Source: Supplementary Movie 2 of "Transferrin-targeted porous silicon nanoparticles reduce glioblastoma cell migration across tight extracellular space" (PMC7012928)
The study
The authors film human U87 glioblastoma cells in a microfluidic chip in which two wide main channels are joined by parallel microchannels, 80 µm long and 3 × 3 µm in cross-section, mimicking tight spaces in brain tissue. They test how porous silicon nanoparticles affect migration.

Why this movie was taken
It shows untreated cells, as a reference for focal adhesion behaviour. Red is cytoplasmic mCherry (cell body); green is talin-GFP, a focal adhesion adaptor protein, introduced by transient transfection. Cells are seeded in one main channel; by the methods, that side has 0% serum and the initially empty side 10% serum as attractant. Live confocal imaging, single panel, no printed clock or scale bar. Timing is uncertain: the supplement says 18 min at 2 min per frame, the methods say talin was imaged every 7 min, and the file has about 38 distinct frames, more than 18 min would give.

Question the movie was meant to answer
How do the shape and position of cells at the microchannels change over time, and where is talin seen meanwhile?

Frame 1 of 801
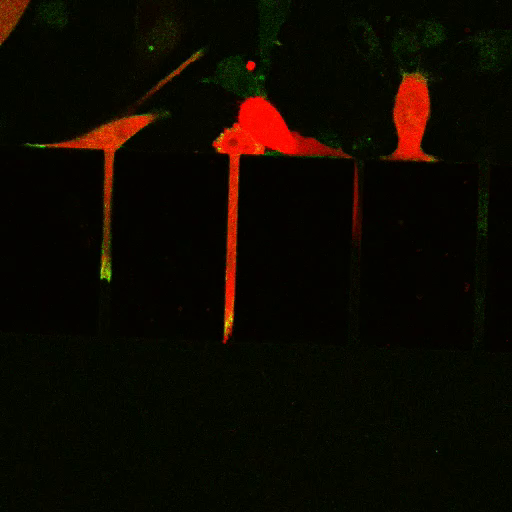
These U87 glioblastoma cells are working out whether to squeeze from a roomy channel into 3 × 3 µm tunnels, probably drawn by serum on the far side. A migrating cell normally pushes out an actin-driven protrusion and anchors it through integrins. Talin links those integrins to actin, so contraction can pull the body forward while rear adhesions let go. The nucleus, stiff and wider than the tunnel, is usually the hardest part to get through. The movie asks how untreated cells manage this and where their talin sits meanwhile.

At the start, cells have committed protrusions but not bodies. One cell lies spread along the wall at a tunnel mouth with an arm more than halfway through, and talin-GFP is concentrated at its tip, as expected if the leading end is gripping the tunnel walls. Its neighbour's arm already spans its tunnel, with the tip at the exit and talin just behind it, while the rounded body, with a dark spot that may be nuclear, stays outside. A third tunnel holds a thin mCherry-filled process with little talin. Another cell stands on the wall between tunnels, with talin at its splayed foot and at its opposite end, so it is probably anchored at both. Talin-GFP brightness varies between cells, as transient transfection would give, so weak signal need not mean few adhesions.

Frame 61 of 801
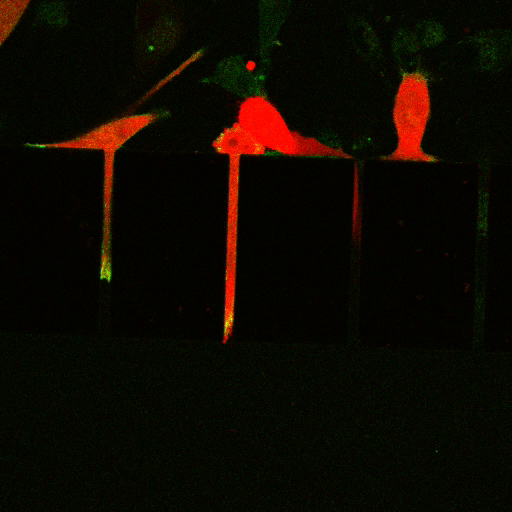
Nothing new can be learned here about movement or adhesion turnover, because this is still the first recorded image. The unchanged talin-rich tips therefore say nothing about how long these ends have gripped the tunnel walls.

The same view does suggest where the second cell's nucleus is. Inside its rounded body lies a compartment about 12-14 µm wide that is bright in mCherry but holds only about half to two thirds of the talin-GFP signal seen in its arm. That fits a nucleus, which small mCherry enters and the much larger talin-GFP largely does not, so the nucleus is probably parked at the tunnel mouth. The dark spot within it, about 3-4 µm across, could then be a nucleolus, since small fluorescent proteins spread through the nucleus but are largely kept out of nucleoli (PMC2660426). A vacuole remains possible without a nuclear dye.

Patchy talin around the lumpy outer margin suggests that this cell also holds on outside the tunnel, so those contacts would have to release before the body could follow. Talin in small membrane folds would look similar.

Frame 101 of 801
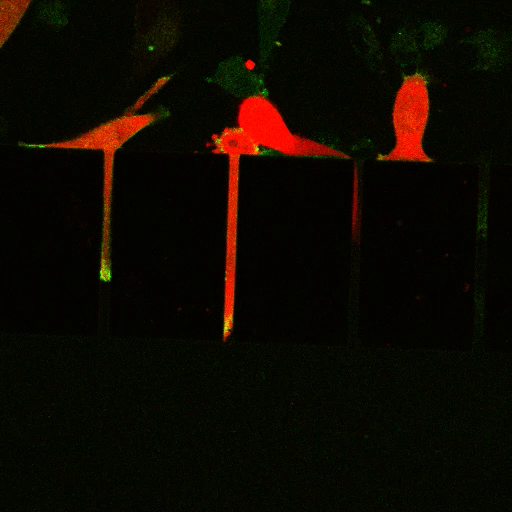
The cells are now reworking their rear and side contacts while their fronts hold. Behind the first cell, the long thin process pulls in to roughly two thirds of its length, as a tail does when its far adhesion lets go and actomyosin tension reels it in. It appears to belong to this cell, though an overlapping neighbour is possible. The same cell's arm along the wall lengthens slightly, while its talin-rich tip in the tunnel stays put, so the released tail has not yet become forward movement.

The body outside the second tunnel has pushed out small round blebs filled with mCherry. Talin stays mostly at the body margin behind them, so the blebs themselves are probably not adhesions. Blebbing usually reflects high cortical contractility and internal pressure, perhaps from pulling a body against the narrow mouth, but stress or light damage could cause it too.

The standing cell's foot gains a talin patch on the side facing the third tunnel and draws in slightly on the other, suggesting adhesion turnover.

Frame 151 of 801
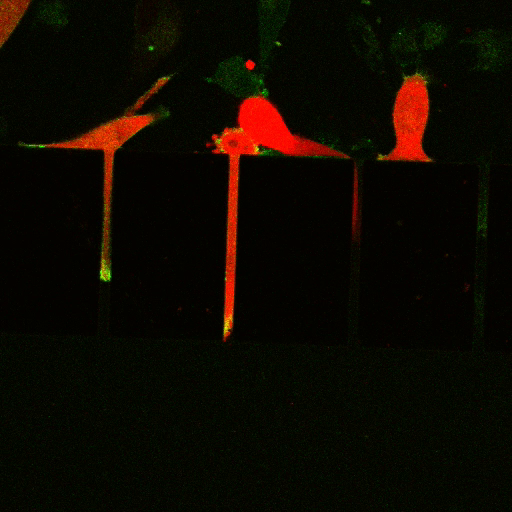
The cells have not been re-imaged since the tail shortened and the blebs appeared, so this view cannot show whether their grips, tail or blebs are stable. In other cells a bleb retracts over about 1-2 min (PMC4632591), close to the stated 2 min between images. Single blebs could therefore come and go between images, and the sampling is too coarse to follow one.

What the view does add concerns the second cell's nucleus. A smaller, fainter dark spot lies a few micrometres from the first, and both fall inside the talin-poor, mCherry-bright compartment filling much of the body. Two spots within one such compartment fit two nucleoli in a nucleus sitting at the tunnel mouth better than unrelated vacuoles, though only a nuclear dye would settle it.

Talin-GFP lines the body margin outside that compartment, with the blebs mostly beyond it. The tension that may drive blebbing is therefore probably acting in a cell whose nucleus is still outside the tunnel.

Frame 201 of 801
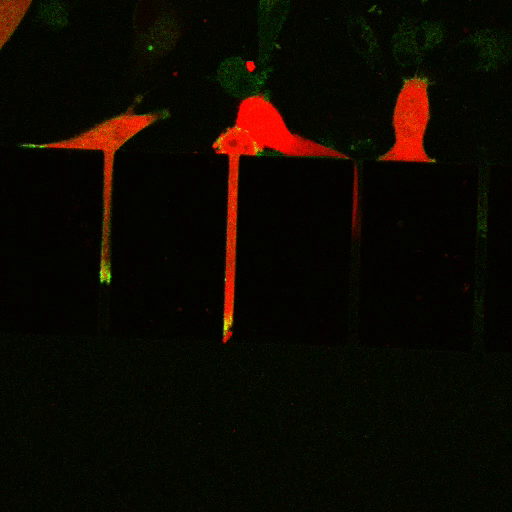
The first cell has almost finished reeling in its tail. The process shrinks from roughly 25 µm to a stub of about 10 µm, ending in a small talin-positive knob with a faint thread beyond it, probably a retraction fibre. Its collapse toward the body supports it being this cell's own tail. At the stated 2 min per image, the tail shortens at about 8 µm per minute, as expected when a far adhesion gives way and tension reels the tail in. The front meanwhile begins to creep, by less than 1 µm, and talin again marks two short prongs along opposite tunnel walls, which fits gripping the sides; the talin-tipped arms outside still hold the body.

The cell at the second tunnel has lost most of its blebs, leaving a smoother margin lined with talin. Blebs normally retract as actin and myosin rebuild a cortex beneath the membrane.

The standing cell shortens slightly from its far end. Talin fades at the foot corner facing the third tunnel and appears at the opposite corner, so its contacts are probably turning over without carrying it toward a tunnel.

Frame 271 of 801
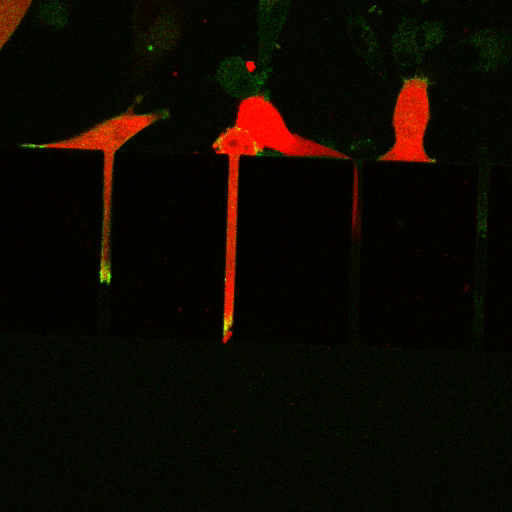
The cells are shown again at the moment when the tail had shrunk to a stub, with no new image since, so the unchanged tail, blebs and talin pattern say nothing about how long adhesions last or whether the cells are under balanced tension.

The view helps with one question of identity. The large, bright mCherry cell beside the second tunnel tapers along the wall to the third tunnel's mouth, where the thin process begins, so that process is probably its arm. If so, this cell too has sent a thin extension ahead while keeping its body outside. Its talin-GFP signal is weak compared with its mCherry, so this cell's adhesions are poorly reported, and the thin line of talin along the wall beneath it may belong to an underlying neighbour instead.

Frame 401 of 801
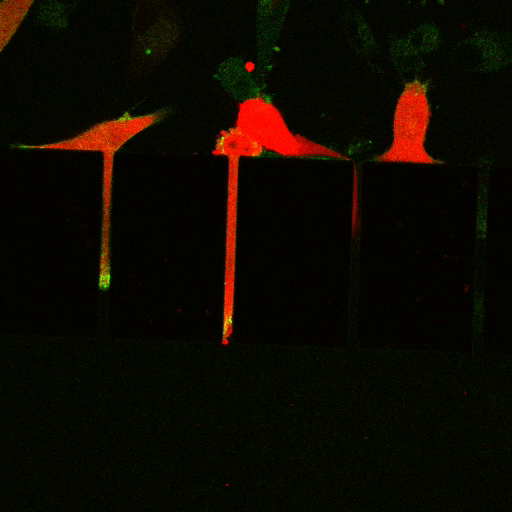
The first cell has turned grip into slow forward movement: its talin-rich tip creeps about 2 µm deeper into the tunnel over two new images, and the two wall-side prongs give way to a blunter, talin-marked end spanning the tunnel. Probably actin growth filled the gap between the side contacts. The mCherry signal inside this tunnel rises by nearly a tenth, while the second tunnel's stays level, so cytoplasm is probably moving into the arm although the body stays outside. Meanwhile the tail stub collapses to a talin-positive bump, leaving a thread, while the arm along the wall extends slightly. Losing its rear hold may help the front, but the creep had begun while the tail was still being reeled in.

The second cell blebs again without advancing its tip: a ring-shaped bleb in one image is replaced by others at different sites in the next. Talin still sits just behind that tip. Repeated blebbing fits high cortical tension, though stress remains possible.

The standing cell broadens its foot along the wall on both sides, and the bright talin corner thins out as the edge spreads. Its far end draws in slightly, leaving talin-positive spikes, probably retraction fibres, so it may be shifting its hold toward the wall.

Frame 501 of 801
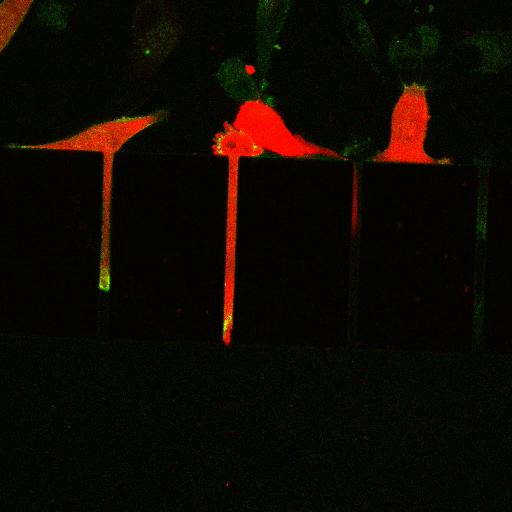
The standing cell is shifting its hold further toward the wall. Its foot sends a thin, talin-rich lobe a few micrometres toward the fourth tunnel, with little mCherry, as expected of a flat, actin-driven edge making new contacts. Meanwhile its far end draws in by about 2 µm and flattens into a talin-lined rim with spikes, so that side is still anchored but probably yielding under tension.

The first cell smooths away its last talin-positive tail bump, and its arm along the wall reaches about 3-4 µm further. Talin now outlines its tunnel tip along both side walls and across the end, around a dimmer centre, which fits contacts all round a tip that spans the tunnel. The tip gains about 1 µm, so it keeps creeping at about the same pace, but losing the tail has not pulled the body in.

The second cell blebs more, with a row of small blebs around talin spots on its outer margin. Its leading end becomes fuller at the exit without spreading beyond it, so this blebbing still brings no progress. These changes all fall between two successive images, so their order is unresolved.

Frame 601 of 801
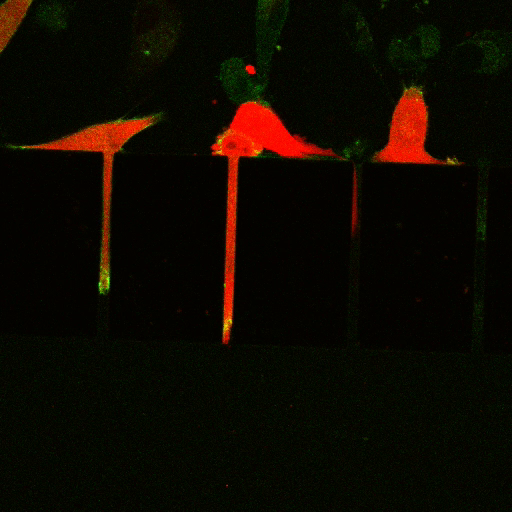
The standing cell is extending along the wall toward the fourth tunnel. Its foot lobe lengthens by about 4-5 µm, and a thin mCherry-filled edge now reaches past the talin patch, which has itself appeared further out with small spikes. That fits actin pushing the edge forward while new adhesions form just behind it and older ones disassemble. The far end draws in only slightly and keeps its talin rim, so the cell is stretching more than relocating.

The first cell's tip creeps less than 1 µm deeper, and its talin breaks into patches along both walls, as expected if contacts are renewed during advance. Its mCherry signal inside the tunnel rises again, by under a tenth, and a small talin-edged foot appears on the wall on the far side of the mouth. The cell is therefore feeding its arm while also broadening its hold outside.

The second cell loses some of its blebs, though several remain around its talin-lined margin, and its leading end narrows without advancing. The blebs change from image to image rather than growing steadily, which argues against simple terminal swelling, but reversible stress could look the same. The large cell beside it roughens its upper edge, but its probable process in the third tunnel does not lengthen.

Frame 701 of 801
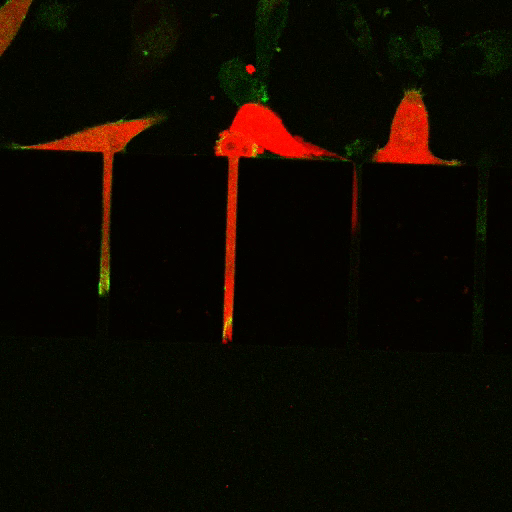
The standing cell has paused its spread toward the fourth tunnel and is consolidating its grip. The foot lobe gains no length, and talin shifts from a raised, spiky patch to a flat streak reaching almost to its tip, as if adhesions have caught up with the stalled edge. The far end draws in by another 1-2 µm but keeps its talin-lined spikes, so tension is shortening the cell without freeing that side.

The first cell's tip barely advances, by about half a micrometre, and talin again marks prongs along opposite tunnel walls, one longer than the other. This return to a forked form fits wall gripping and filling of the gap alternating during its slow creep.

The second cell keeps small blebs around its talin-lined margin, and its tip does not move. The two dark spots in its body remain inside the talin-poor, mCherry-bright compartment, so they still fit nucleoli in a nucleus that has not entered the tunnel. Behind the large cell, a talin-positive neighbour gains a bright talin cluster near their contact, perhaps adhesions or folded membrane.

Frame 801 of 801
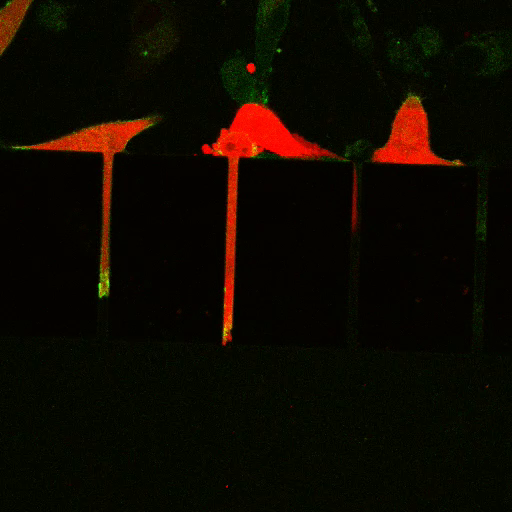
The second cell shows its largest blebs yet. Round, mCherry-filled protrusions now bulge up to about 6 µm from its outer side along the wall, one of them a ball about 4 µm across, while talin stays mainly at the body margin behind them. That fits membrane detaching from a contracting cortex rather than new adhesive spreading, though accumulating stress is possible. Its leading end turns lumpy, and its talin patch sits slightly closer to the exit, but the tip stays at the exit and the cell does not emerge.

The standing cell resumes its spread: mCherry-filled cytoplasm reaches about 2 µm past the talin near its foot tip, while the far end narrows and draws in 2-3 µm, still talin-lined. The first cell's tip gains about 1.5 µm, its largest step so far, and its talin becomes patchy again. Its mCherry signal in the tunnel is now about a third above the start, while the second tunnel's has barely changed, so the arm is filling as well as lengthening.

By the end, untreated cells have repeatedly remodelled talin-marked contacts at their fronts and margins, yet no body has visibly entered a tunnel.

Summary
Untreated U87 cells at 3 × 3 µm tunnels extend thin arms ahead of their bodies, probably toward serum, and grip through integrin contacts that talin links to contractile actin. These contacts kept changing, but no body entered a tunnel. The file holds only nine distinct images, each repeated for about 100 frames, so frames 61, 151 and 271 show nothing new. Nine images span 16 min at 2 min each, close to the supplement's 18 min; at the methods' 7 min they would span 56 min.

The first cell's tail shrank from about 43 µm to 26, then 10 µm by frame 201, and the last bump was gone by 501. Its talin-rich tip crept about 6 µm deeper, roughly 0.4 µm per minute at 2 min per image once started at 201, while its arm along the wall lengthened by about 6 µm. mCherry inside its tunnel rose by about a third, but stayed level in the second tunnel, so cytoplasm was probably entering the arm. The second cell's arm spanned its tunnel throughout, its tip staying at the exit. Its body blebbed in every image, most at 101, 501 and 801. The standing cell shortened from about 38 to 30 µm while its foot widened from about 25 to 40 µm, mainly toward the fourth tunnel after 401. The third tunnel's thin process did not advance.

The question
The movie answers this partly. Shape changed far more than position: the first cell lost its tail (frames 1, 101, 201) and crept forward (201, 401, 801), the second blebbed variably (101, 201, 801), and the standing cell flattened along the wall (201, 601, 801). Talin-GFP concentrated at the first cell's tunnel tip, just behind the second cell's tip, along outer margins, and at the standing cell's far end and spreading foot. These places suit adhesions, but membrane folds could look similar, and transfection varies between cells. The movie does not show body entry, nuclear passage or emergence from a tunnel. It is probably too short to: U87 cells can cross 3 µm channels within 24 h (PMC7908697), and in the companion 8 h movie of untreated cells, some stained nuclei stay at tunnel mouths behind long arms.

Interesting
The first cell's tip advanced mainly after its tail had begun to collapse, then kept creeping. Losing the rear hold may free tension or membrane for the front. I have low confidence, with one cell and only a sequence as evidence. Cutting tails by laser and tracking tips against uncut cells would test this.

The same tip varied between two talin prongs along opposite walls (1, 201, 301, 701) and a blunter or patchier end (101, 401-601, 801). Wall gripping and actin filling may alternate. Confidence is low, because a 3 µm tunnel is barely resolved and images are minutes apart. Faster, higher-resolution imaging of talin with actin and vinculin would help.

The second cell's nucleus is probably parked at its tunnel mouth: a 12-14 µm compartment is bright in mCherry, poor in talin and contains two dark spots that fit nucleoli. Blebs formed around this body while its arm stayed put, with talin mostly behind them. Failed pulls of a nucleus against a narrow mouth could raise cortical tension, but light or stress could also cause blebbing, and blebs that retract in 1-2 min (PMC4632591) are sampled too coarsely to call true bouts. Compare wider tunnels, lower light and myosin inhibition, with a nuclear dye and a myosin reporter at intervals of a few seconds.

